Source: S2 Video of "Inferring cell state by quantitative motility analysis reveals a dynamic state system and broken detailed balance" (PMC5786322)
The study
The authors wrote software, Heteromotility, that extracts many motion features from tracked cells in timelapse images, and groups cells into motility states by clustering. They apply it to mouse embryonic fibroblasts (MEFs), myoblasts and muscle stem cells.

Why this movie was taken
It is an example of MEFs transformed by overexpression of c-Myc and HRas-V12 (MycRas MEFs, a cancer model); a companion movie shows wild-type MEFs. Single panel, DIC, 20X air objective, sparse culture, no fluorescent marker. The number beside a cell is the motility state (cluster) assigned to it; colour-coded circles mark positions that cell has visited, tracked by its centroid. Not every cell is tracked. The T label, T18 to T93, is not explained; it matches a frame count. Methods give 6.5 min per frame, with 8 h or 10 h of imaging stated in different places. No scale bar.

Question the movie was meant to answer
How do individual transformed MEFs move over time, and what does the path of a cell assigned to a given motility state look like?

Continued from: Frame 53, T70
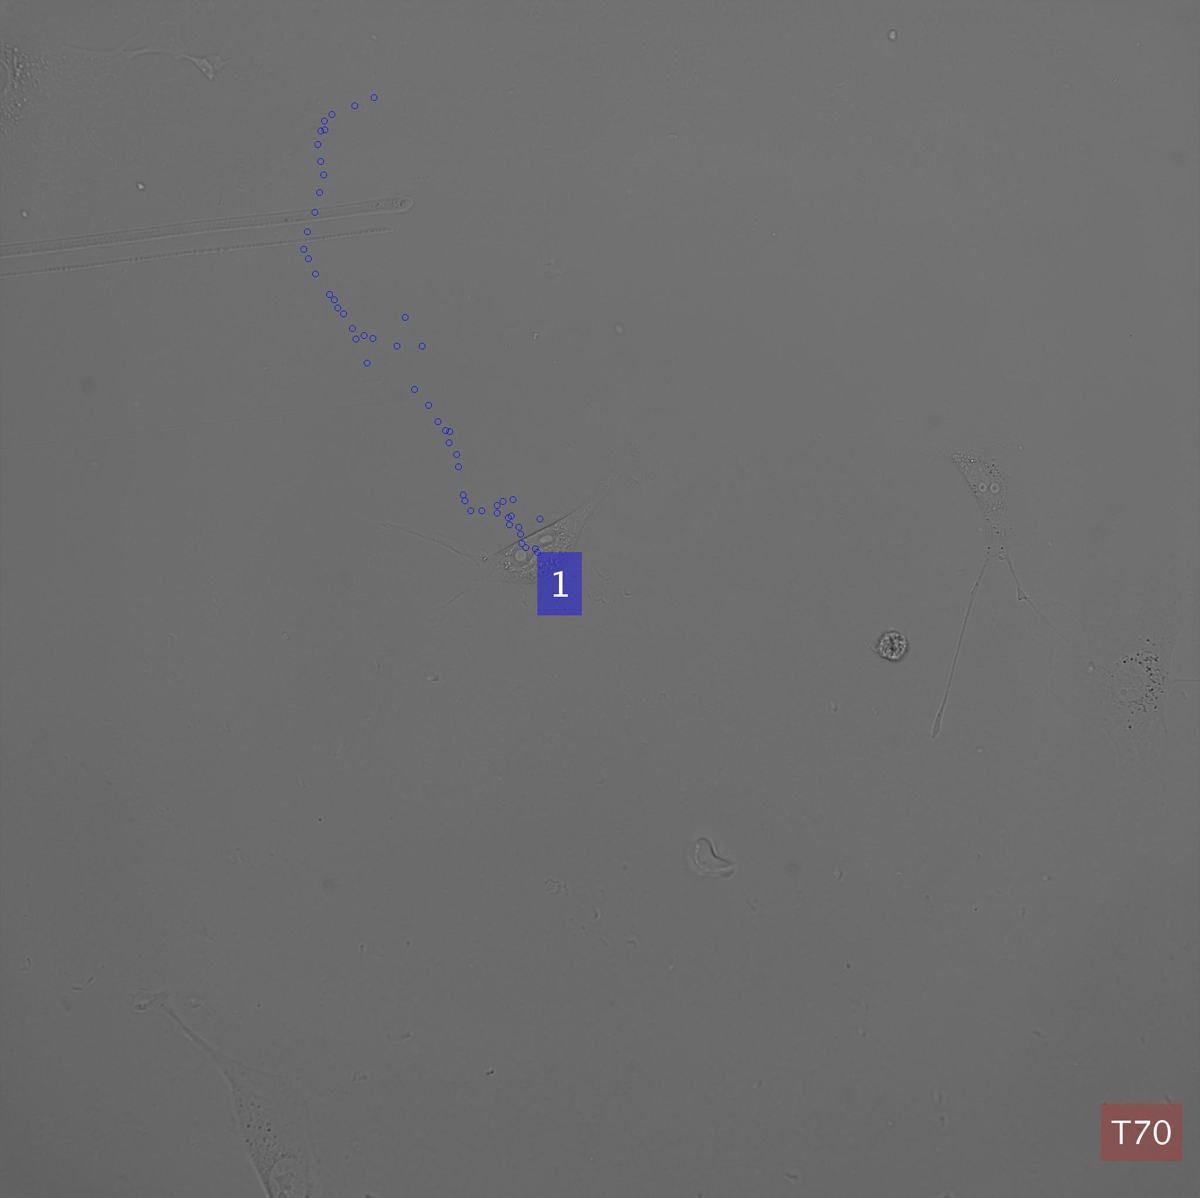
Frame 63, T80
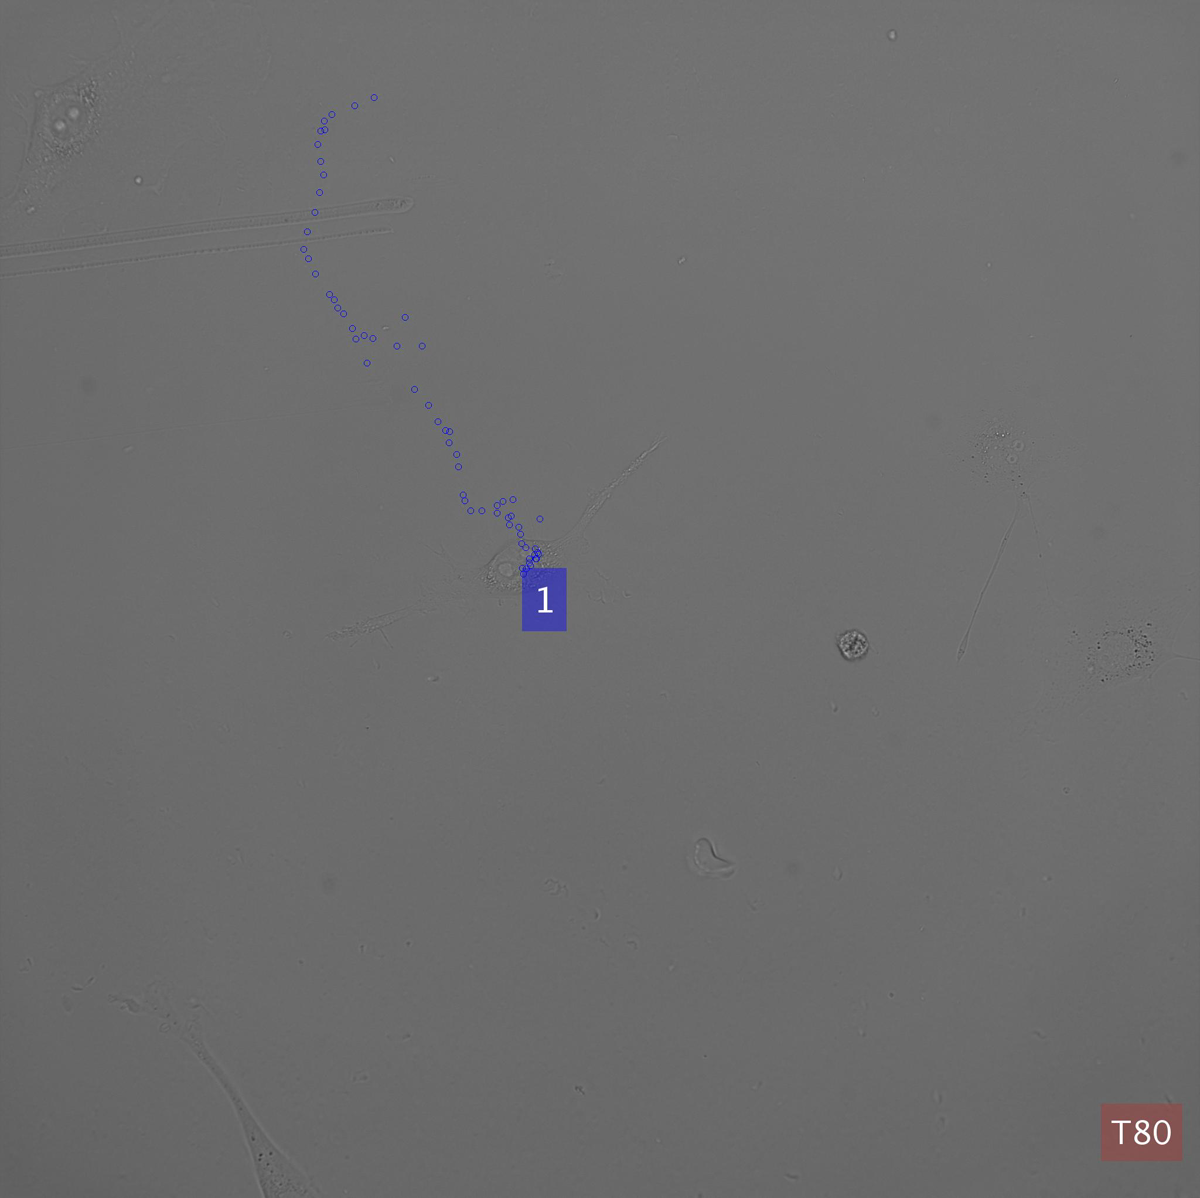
The tracked fibroblast regrows the arm it had just lost and sends out a new one opposite, then nearly stops, stretched between them. By T73 a faint strand along the old arm's line has become a thick process with a splayed tip. Actin assembly and cytoplasmic refilling, probably along still-attached retraction fibres, could explain this fast regrowth. The tip then holds its place to T80 while the shaft slims, suggesting another shift from front to anchor, though softer focus may exaggerate the thinning.

On the opposite side, a ragged fan appears at T74, barely joined to the body. Its shaft becomes visible by T76, its branches spread farthest at about T77, and by T80 they have gathered into a granular process. Meanwhile the old, thread-like tail draws in and is almost gone. Balanced traction between the two arms probably traps the body: centroid positions cluster, and the clearer nucleolus-like profile drifts only slightly away from the regrown arm.

The granular cell's body shifts modestly and spreads, while its tail holds until T73, shortens quickly to T77, then slows, consistent with adhesion release. The corner cell moves into view. The lower cell's nucleus leaves view while its arm remains stretched.

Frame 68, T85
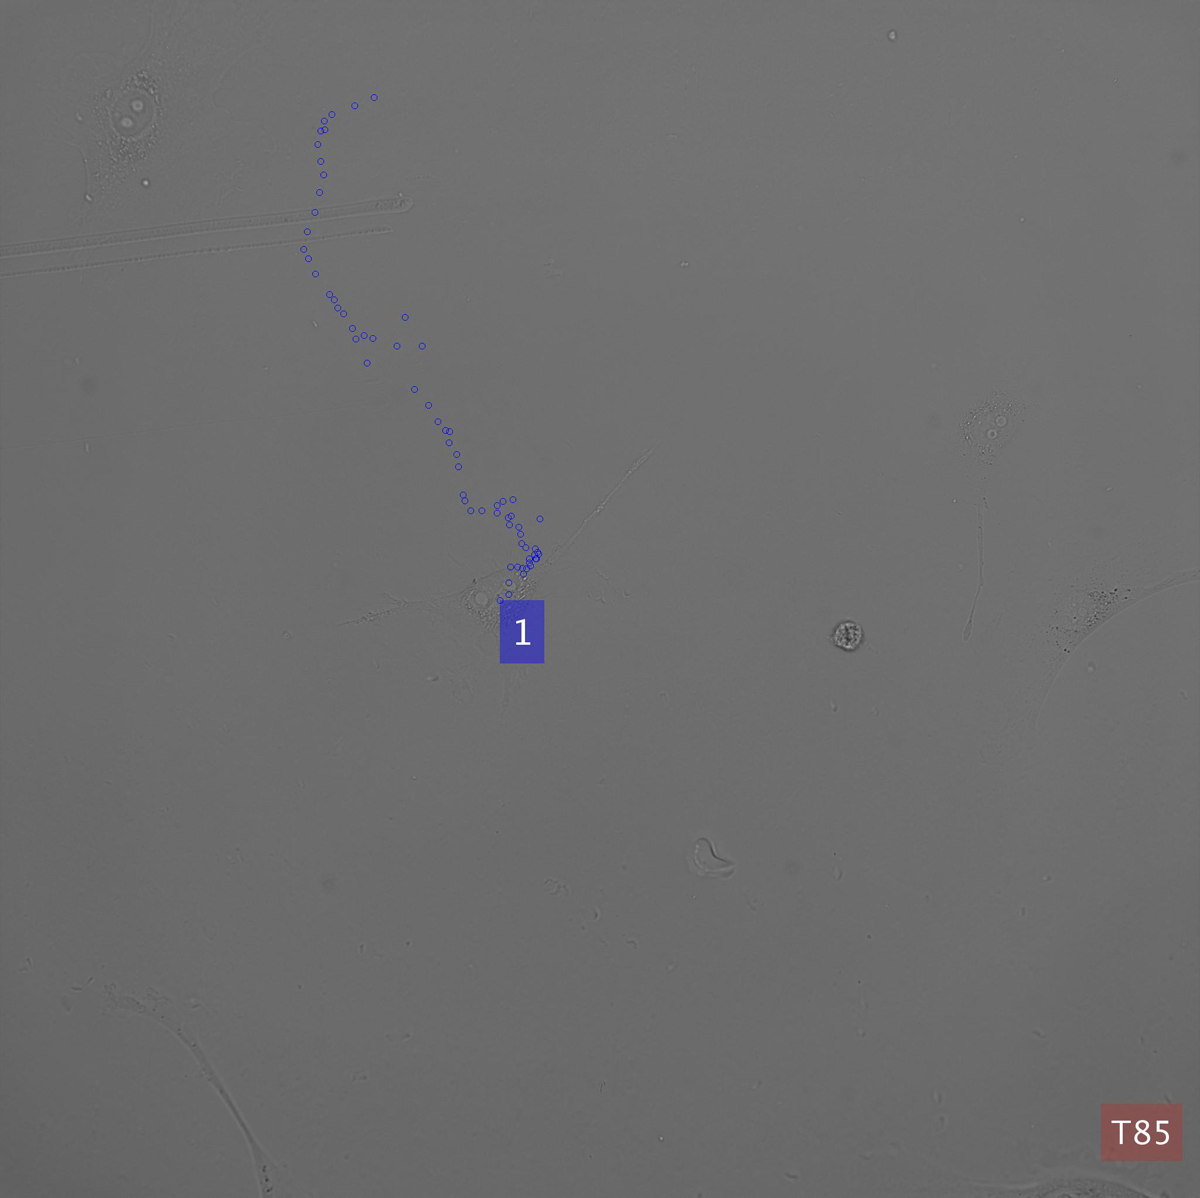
The tracked fibroblast breaks its stall and moves its body away from the regrown arm. It barely moves until T82, then takes several steady steps, and its clearer nucleolus-like profile travels with the centroid, so this is real translocation. The arm's shaft thins to a strand while its tip slips back only slightly, supporting the anchor reading: it now acts as a stretched tail. The opposite process keeps its reach, becomes more visibly joined to the body and gains a small fork. Traction there probably won, but the path bends between that process and the partly hidden underside. A faint strand below could be new protrusion or a retraction fibre.

The granular cell's body moves away from its anchored tail, whose tip creeps after it. The second granular cell advances and stretches along a long, smooth concave edge, probably actomyosin-tensioned. The corner cell advances quickly; its single nuclear outline encloses two bright nucleoli of much the same size as the tracked cell's paired profiles, strengthening the view that those are nucleoli too. The lower cell's body has nearly left view behind its still-attached arm.

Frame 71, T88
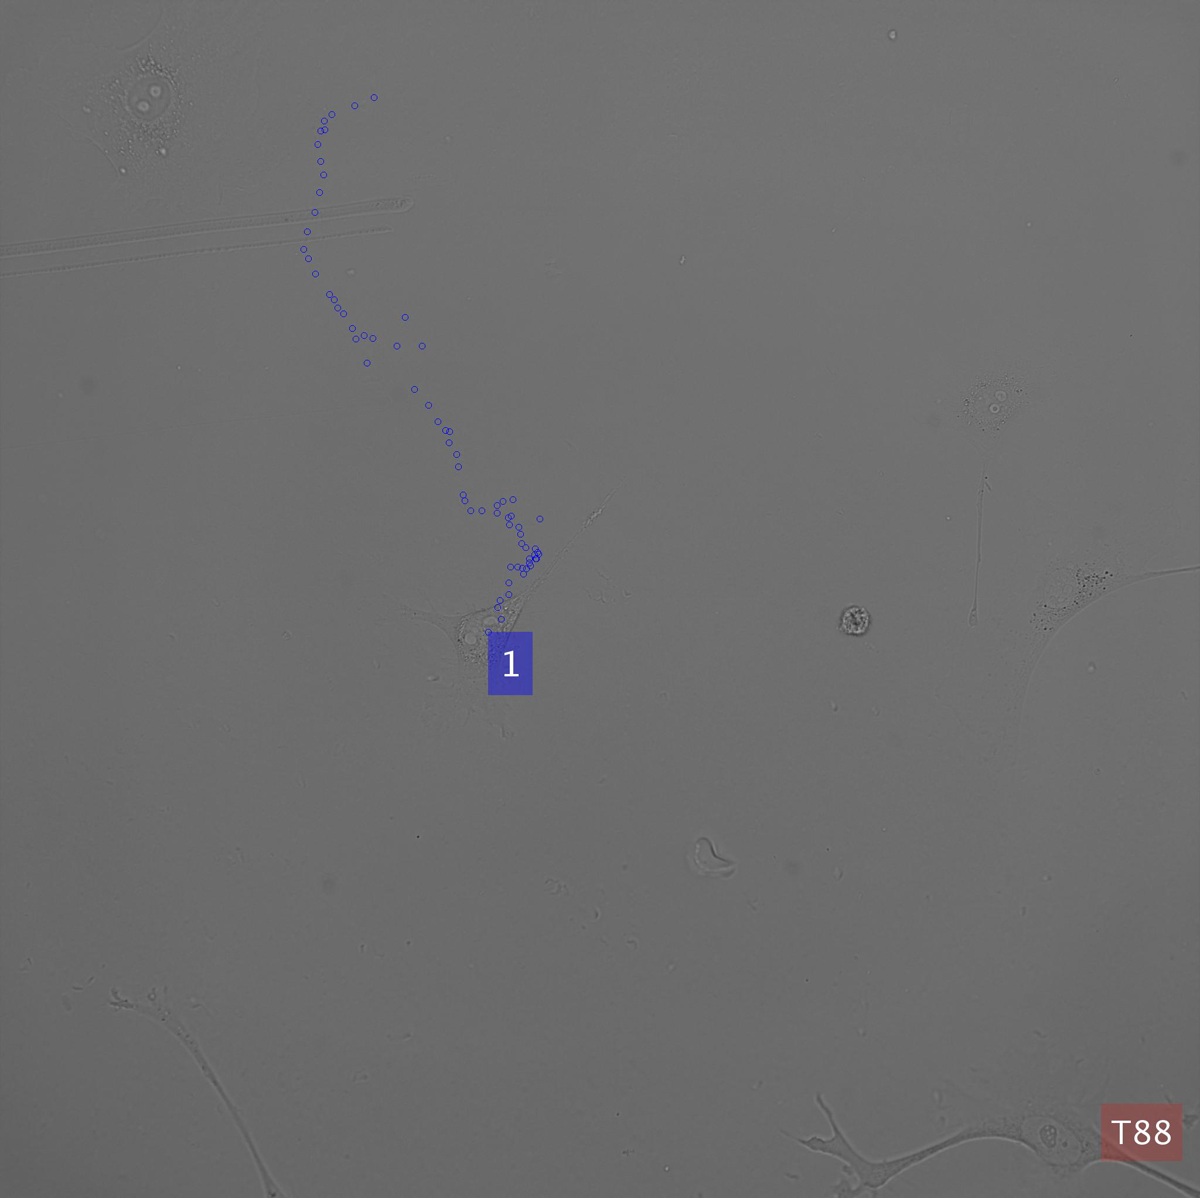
The tracked fibroblast turns toward its partly hidden underside while both older processes give way. The arm that had become a tail shortens most in the first interval, then draws in slowly. By T88 it is a faint strand with a small knob, as expected if tip adhesions partly fail and tension recoils. The opposite process also loses reach and ends in a short fork, correcting my T85 guess that its traction had won. The nucleolus-like profiles advance steadily with the centroid, so this is translocation. Faint, ragged strands beyond the underside probably mark a spreading front, although some could be retraction fibres.

A new cell advances quickly from the lower border behind a long, branched arm, its nucleus following; the smooth, curved edge of that arm suggests actomyosin tension. The granular cell's body and tail tip now advance together, so tail release keeps pace. The lower cell's arm stays anchored, but its end fan condenses into a knobbly tip, suggesting reduced protrusion.

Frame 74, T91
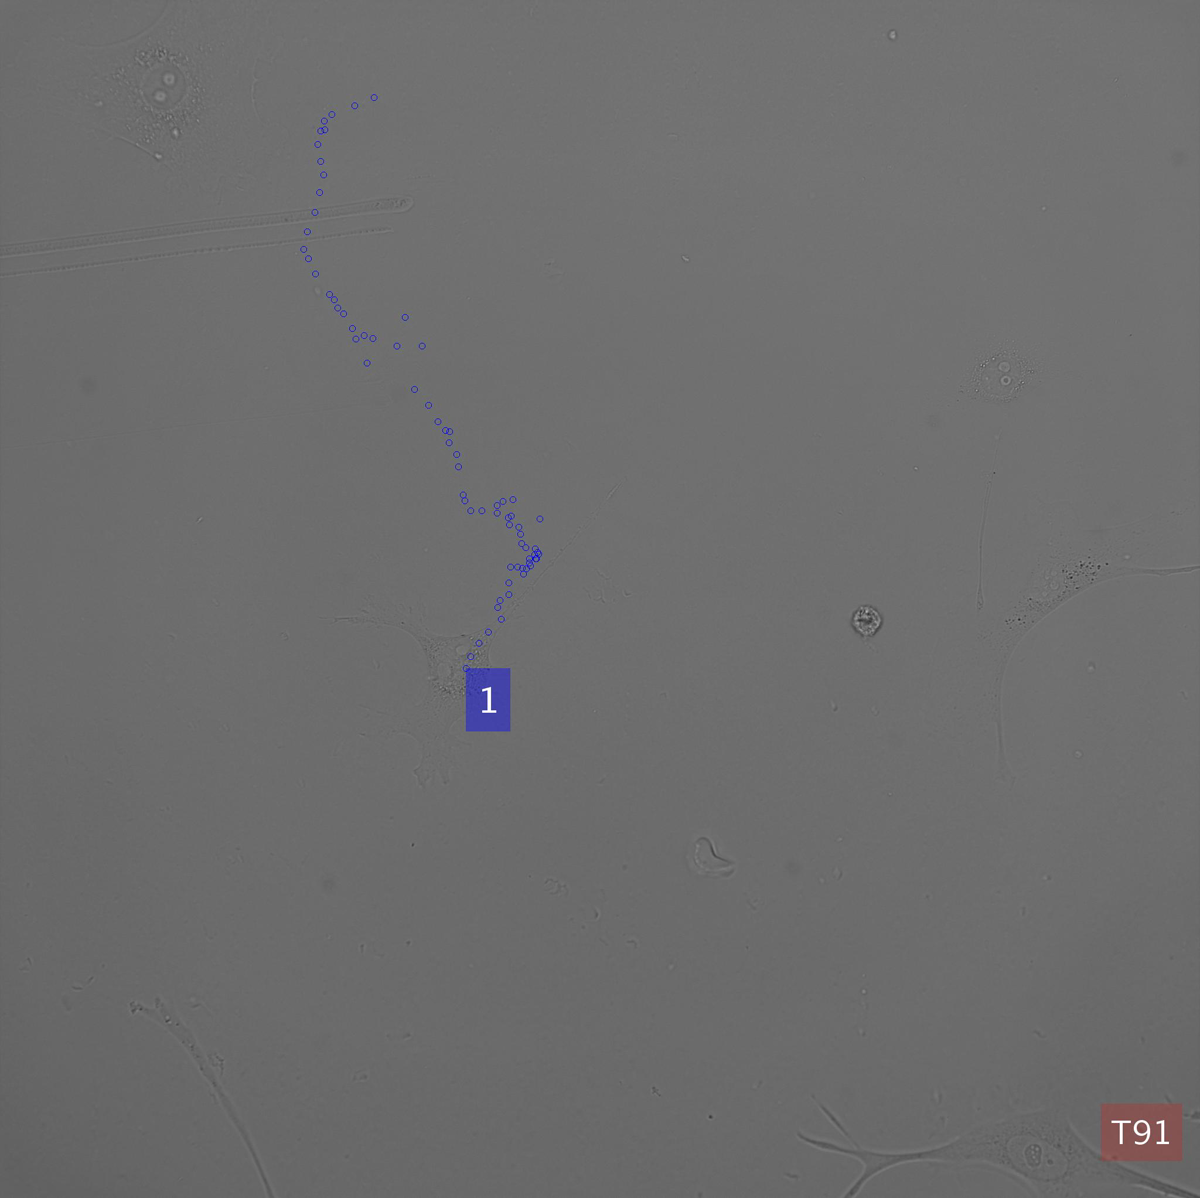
The tracked fibroblast keeps crawling toward its underside, and the front suspected there at T88 is now clearer. Ragged fans of membrane reach well beyond the label by T91, and the body follows in even centroid steps matched by the nucleolus-like profiles, so this is translocation. Meanwhile the old tail slims and its tapered base is drawn into the body, but its far, knobbed end stays almost where it was at T88. The faint strand between them therefore still looks like a stretched tether rather than a released tail, though a weak one, since the body's steps do not shorten. The side process is not simply retracting as I wrote at T88: it is now a longer, thin strand, so side protrusion continues.

The granular cell's body now outruns its tail tip, so the tail lags again. The second granular cell extends a long process along a smooth, probably tensioned edge. The branched cell's nucleus advances while its arm tips hold place and slim, consistent with anchors it pulls against. The lower cell's arm tip withdraws slightly.

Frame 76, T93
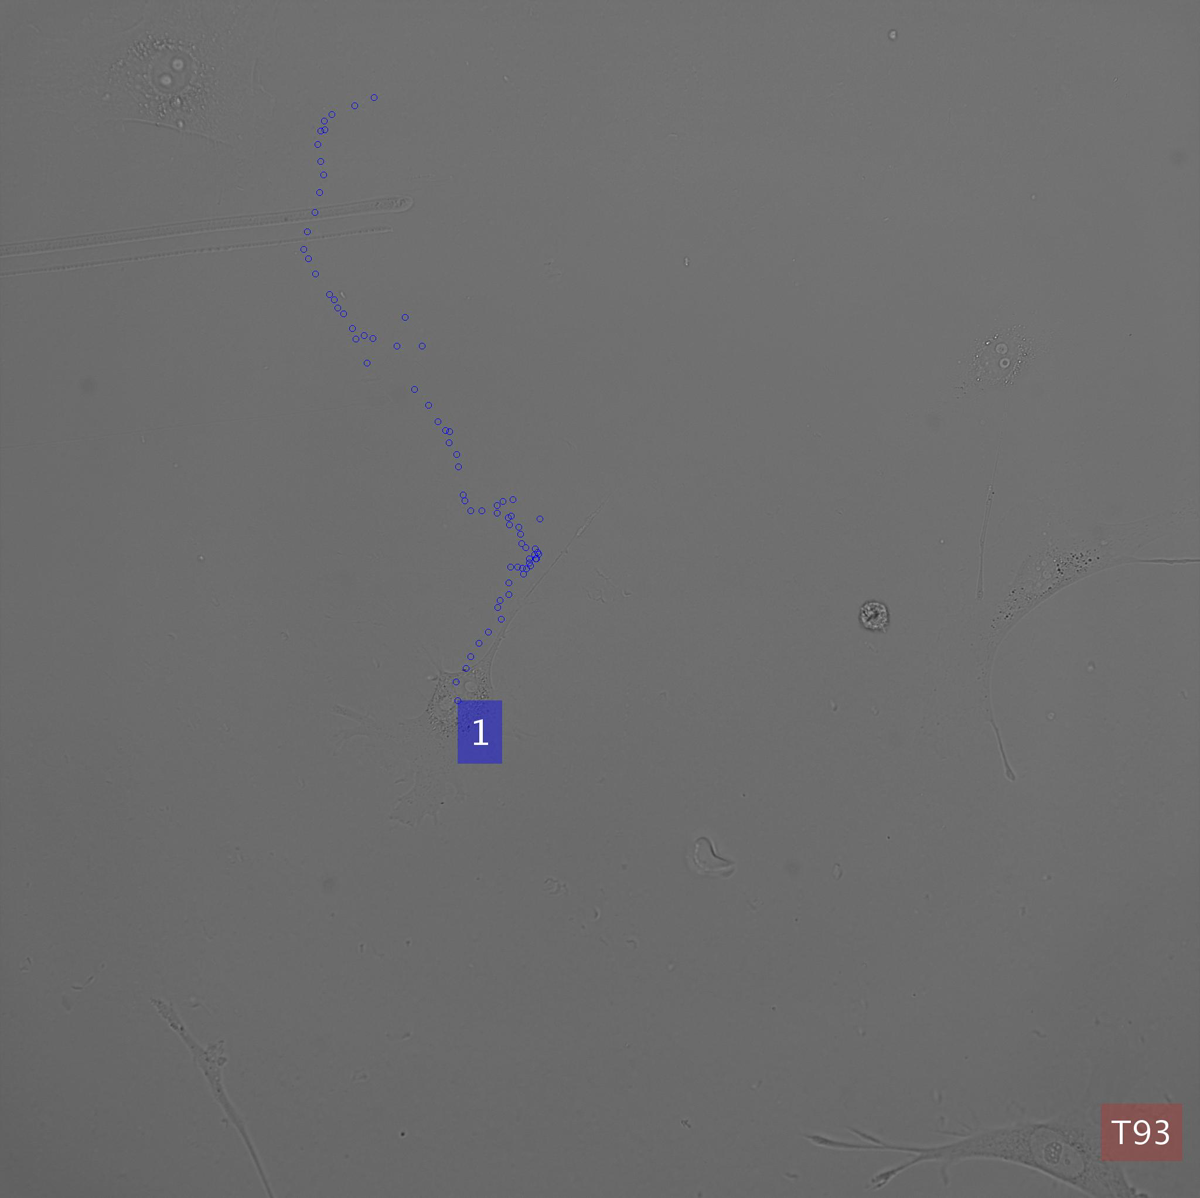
The tracked fibroblast drops its side process and keeps crawling toward its underside. The process shortens at T92 and is little more than a corner by T93, consistent with adhesion failure and actomyosin recoil, so the T91 regrowth was brief. The faint, ragged fan reaches further ahead, with a smaller ragged strand spreading beside it, while the centroid and nucleolus-like profiles advance together. The old tail's strand is still continuous with the body, and its far end has slipped in only slightly, so a thin tether persists without stopping the cell.

The branched cell pulls its arm branches inward while its nucleus shifts slightly back, weakening the view that those tips still anchored its advance. The lower cell's arm loses its end fan and withdraws further. The granular cell keeps outrunning its tail.

State 1 here therefore spans a long net migration of directed runs broken by stalls and sharp turns. Repeated protrusion, anchoring and release probably drive it, but one path cannot define the state or show what transformation contributes.

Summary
The transformed fibroblast crawls by repeatedly extending arms, anchoring them and letting them go. Actin assembly probably pushes out ragged fans, adhesions hold the tips, and actomyosin tension pulls the body until one anchor fails. The cell turned from its first heading by T25 and absorbed its second tail by T29, then advanced to about T33. Opposed arms slowed it from T34 to T44. Losing those arms (T39, T45, T46) freed it to move broadside until T53, trailing a tail along the last arm's old line. It then grew an arm along its long axis (T54–T56) and hauled its body along it (T57–T61). A slow sideways slip to T70, while held by three processes, gave way to a near-stall from about T73 to T82 between a regrown arm and a new opposite one. From T82 it travelled away from the regrown arm, then turned toward a spreading underside front through T93, with a thin tail still attached. At 6.5 min per frame this spans about 8 h. The untracked granular cell also anchored, stretched and released its tails.

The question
Partly answered. The tracked cell, labelled state 1 in every frame shown, travels several body lengths; its net displacement is a little over half its path length. Its path is a chain of directed runs joined by sharp turns and tight clusters: a smooth early run (T37), scattered points around the stall (visible at T47), and dense clustering between longer runs (T70, T93). Runs cover roughly 13 pixels net per frame, against about 3 in the T73–T82 stall. The scattered points at T41–T45 largely follow changing outline, so they overstate travel; the paired nuclear profiles confirm real translocation afterwards. In the companion wild-type movie, over the same number of frames, the two labelled cells carry states 3 and 2. Each ends only about a tenth of its path length from its start and, if the scale is the same, about an eighth as far away as this cell. That fits state 1 being a more directed, far-travelling mode. Still, one transformed track and two wild-type tracks cannot define the states or show an effect of transformation. Neighbours here also move, from steadily advancing to holding a long-lived arm, but carry no state label.

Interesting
1. Arms and tails re-form along old lines. A recoiled arm re-extended at T43, a tail took shape by T48 on the line of the arm lost at T46, and another arm regrew along its faint strand between T70 and T73. Retraction fibres may act as a short-term directional memory. Fairly sure of the pattern, less of the cause. Test: image membrane and paxillin, cut the fibres by laser, and compare regrowth angles with chance.

2. The cell body lags its outline. The arm extended by T56, but the nucleus moved along it fastest from T57 to T61, having first kept to its old heading. Protrusion may choose the direction before traction moves the nucleus. Fairly sure for this episode. Test: label nuclei and actin, measure the lag across many cells, and inhibit myosin II or nucleus–cytoskeleton linkers.

3. The tracked cell holds two rounded profiles that move together from the first frame. They are probably two large nucleoli in one nucleus: each is about a quarter of a neighbour's nuclear width, matches the corner cell's nucleoli, and keeps a nearly fixed distance from its partner for most of the movie. Two nuclei, each with one nucleolus, are less likely but not excluded, as no nuclear outline is clear. MYC is known to raise nucleolar activity and ribosome production [PMC8834138], but nothing here shows that it enlarged these. Test: stain DNA, lamin and fibrillarin in transformed and wild-type cells.

